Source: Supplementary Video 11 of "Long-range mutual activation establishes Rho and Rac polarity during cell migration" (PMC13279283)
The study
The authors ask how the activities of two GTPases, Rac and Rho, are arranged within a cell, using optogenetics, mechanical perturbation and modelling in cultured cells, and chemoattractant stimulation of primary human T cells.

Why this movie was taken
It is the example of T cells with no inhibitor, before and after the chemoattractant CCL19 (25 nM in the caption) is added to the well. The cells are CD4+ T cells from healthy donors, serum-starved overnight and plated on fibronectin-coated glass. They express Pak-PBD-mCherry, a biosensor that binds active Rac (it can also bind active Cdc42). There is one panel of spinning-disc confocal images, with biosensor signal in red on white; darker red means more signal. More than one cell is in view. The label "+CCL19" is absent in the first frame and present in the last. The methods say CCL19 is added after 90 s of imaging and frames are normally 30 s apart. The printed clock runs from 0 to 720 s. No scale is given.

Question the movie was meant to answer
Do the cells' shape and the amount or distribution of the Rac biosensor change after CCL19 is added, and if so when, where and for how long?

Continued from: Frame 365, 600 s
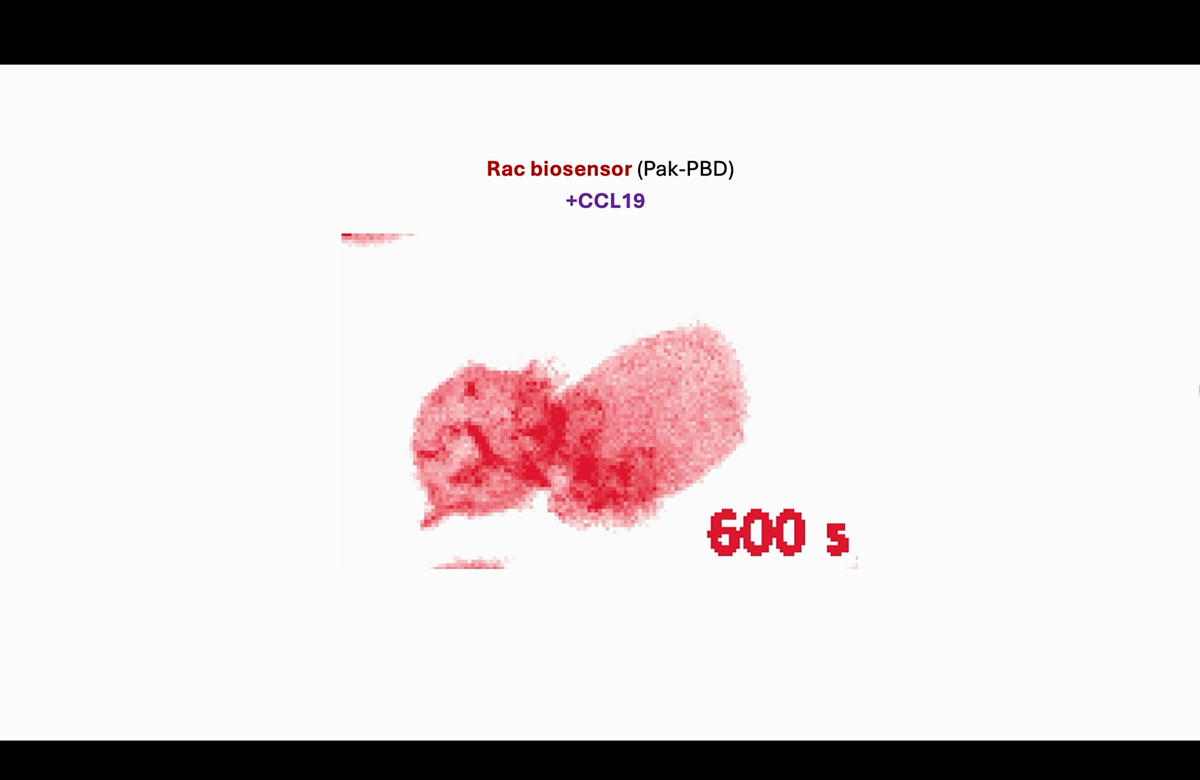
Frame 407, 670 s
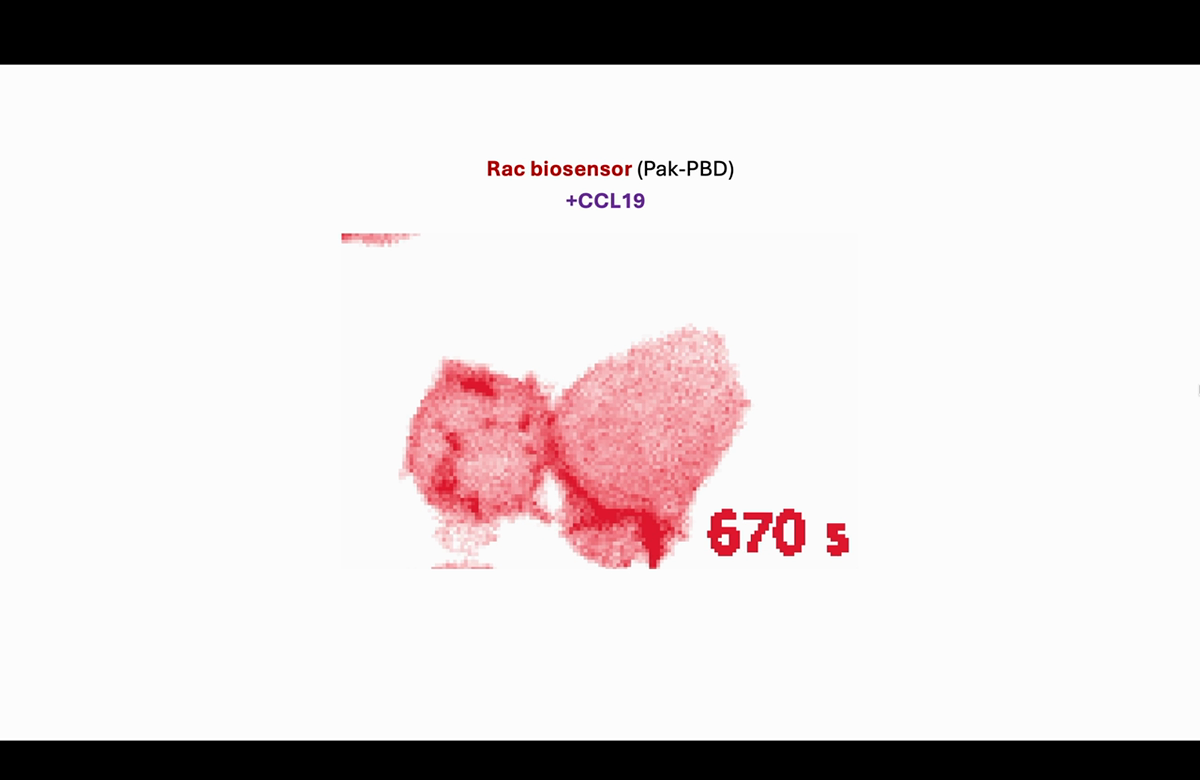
The large T cell rebuilds its front at the margin, then turns it away from its neighbour by 670 s, 580 s after the CCL19 label appears. By 610 s the surface mesh gives way to a dense Pak-PBD band, which forms a nearly continuous crescent along the contact and adjoining free flank by 640 s. The enrichment then shifts: by 650 s the flank carries the densest wedge, and by 670 s a new lobe extends there with a dense band across its base, while the contact side thins and a gap opens beside it. Active Rac probably spreads into unobstructed membrane, where actin can push outward, while the contact zone loses the competition. The basal band may partly be folded membrane. The rear becomes more angular without advancing, so the front again steers without moving the body.

The smaller cell does not keep the axis suggested at 600 s. It loses its far-side point by 610 s, cycles through projections and pale fringes on several sides, and retains scattered patches, remaining multipolar.

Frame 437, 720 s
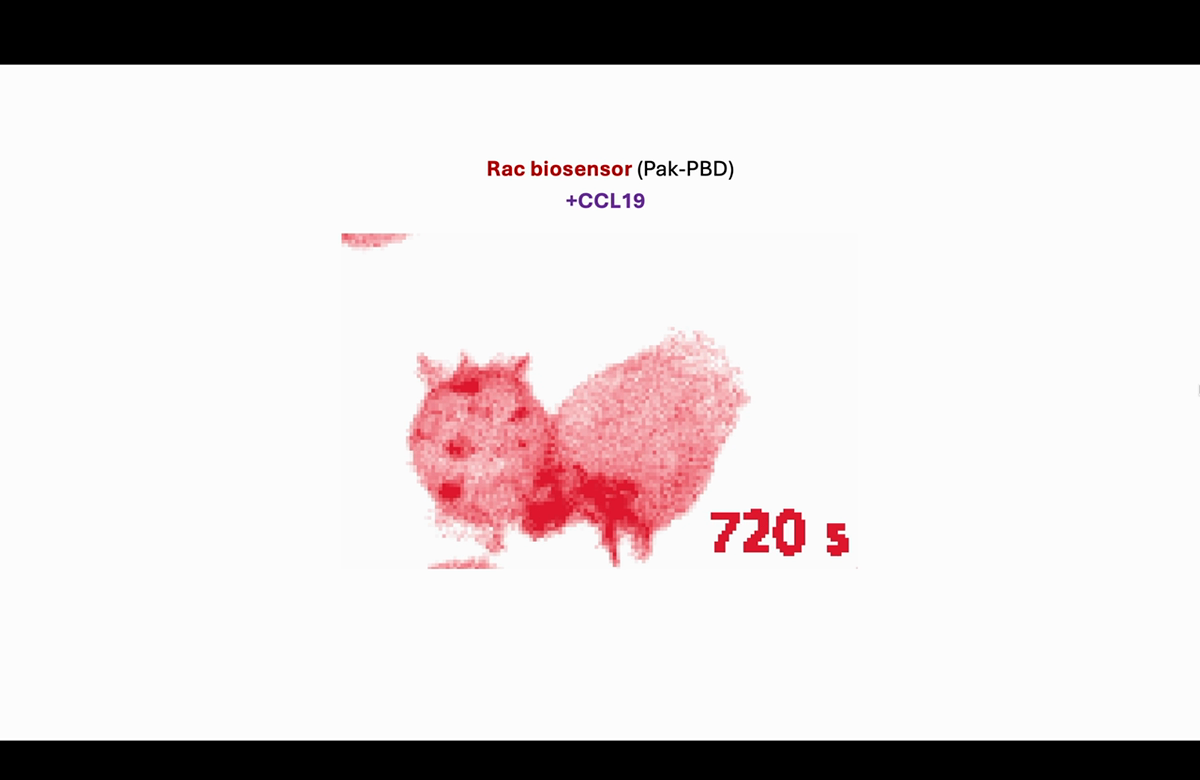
The large T cell swings its front back toward its neighbour, so the turn away at 670 s was temporary and the contact zone had not lost for good. Its new lobe fills with Pak-PBD-rich folds by 690 s, suggesting that the sheet collapsed into ruffles. The gap closes by 700 s, and a dense band runs from the contact along the flank. By 720 s the band has become a dense clump at the contact, perhaps partly the smaller cell's, and a surface mesh with two spikes, while the outer flank is smooth. The rear tip, already paler than the interior since about 600 s, becomes patchy and frayed with little further advance, probably a thin, anchored tail, though it may be out of focus.

The smaller cell pushes a dense stalk toward the field edge by 690 s, shortens it, then raises points on another side, remaining multipolar.

Thus, 630 s after the label appears, the large cell remains polarised. CCL19 probably sustains Rac activity, while local competition sets its position; one cell cannot establish how general this is.

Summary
T cells sense CCL19 through CCR7, which in other work activates Rac through DOCK2, and so branched actin (PMC8458560). Local feedback and competition probably then decide where Rac stays active. Before CCL19, the large cell was round with weak, flickering rim enrichment of Pak-PBD, while its smaller neighbour made brief projections. From 90–100 s both cells spread, protruded and ruffled at many sites. The large cell became bipolar by 170 s. It drew back to its resting footprint by 260 s. One end won between 290 and 310 s, and by 340 s a single front faced a smooth, unenriched rear. The winning side was nearly opposite the stretch most enriched at rest, so the early bias did not set the final axis. The rear advanced about a fifth of a diameter at 340–380 s as the cell shrank, but the body slipped back over most of that by about 460 s. It bridged to the smaller cell by 530 s, and its rear then crept toward the contact by about a sixth of a diameter by 640 s. The front turned away at 670 s and returned by 720 s. The smaller cell stayed multipolar throughout. Rho, probably contracting the rear and flanks, was not imaged.

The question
Partly answered. Shape and sensor distribution clearly change after CCL19. Footprints grow by about a fifth; the large cell stays enlarged until 250 s. It goes from round (0 s) to bipolar (170–280 s), then to one-sided enrichment (340 s), which lasts to the end, 630 s after the label appears. The smaller cell changes shape repeatedly but keeps scattered patches. Onset is within about 10 s of the label, although some edge activity precedes it. The amount of active Rac is not established: total in-plane signal rises only about a tenth in each cell just after the label and this does not persist, the strongest signal is clipped in the display, and spreading, focus, folded membrane, unbound probe and Cdc42 may all contribute. Without a vehicle control here, and with few cells, causation by CCL19 is likely but unproven.

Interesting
1. The large cell held two opposed Rac-rich ends for nearly two minutes before one won. Competition for shared activators could explain this, as could membrane tension, a long-range inhibitor of protrusion in neutrophils (PMC4900667). The sequence is clear; the mechanism is a guess. Optogenetic Rac activation at one end, with tension measured or altered, would test it.

2. Once single, the front kept collapsing, rebuilding and turning without lasting progress. Rac-driven local inhibition, which destabilises fronts in HL-60 cells (PMC10553818), could do this, as could poor adhesion. In other work human T cells respond to CCL19 mainly by moving more rather than by following a gradient (PMC8033042). Measuring front lifetime under partial Rac inhibition and on different adhesive coatings would separate these.

3. The smaller cell remodelled without polarising, and its dense patches were present before CCL19. It may differ in CCR7 level, activation state or contractility. The difference is clear, but rests on one cell of each kind. Measure CCR7 and myosin activity in many tracked cells, with a membrane marker to identify the patches.

4. The large cell's front repeatedly favoured its neighbour, and contact coincided with strong enrichment. Contact might stabilise Rac, or overlapping membranes might only add signal. Confidence is low, because the front formed before contact. Compare isolated with paired cells, labelling each differently and normalising sensor to a membrane marker.

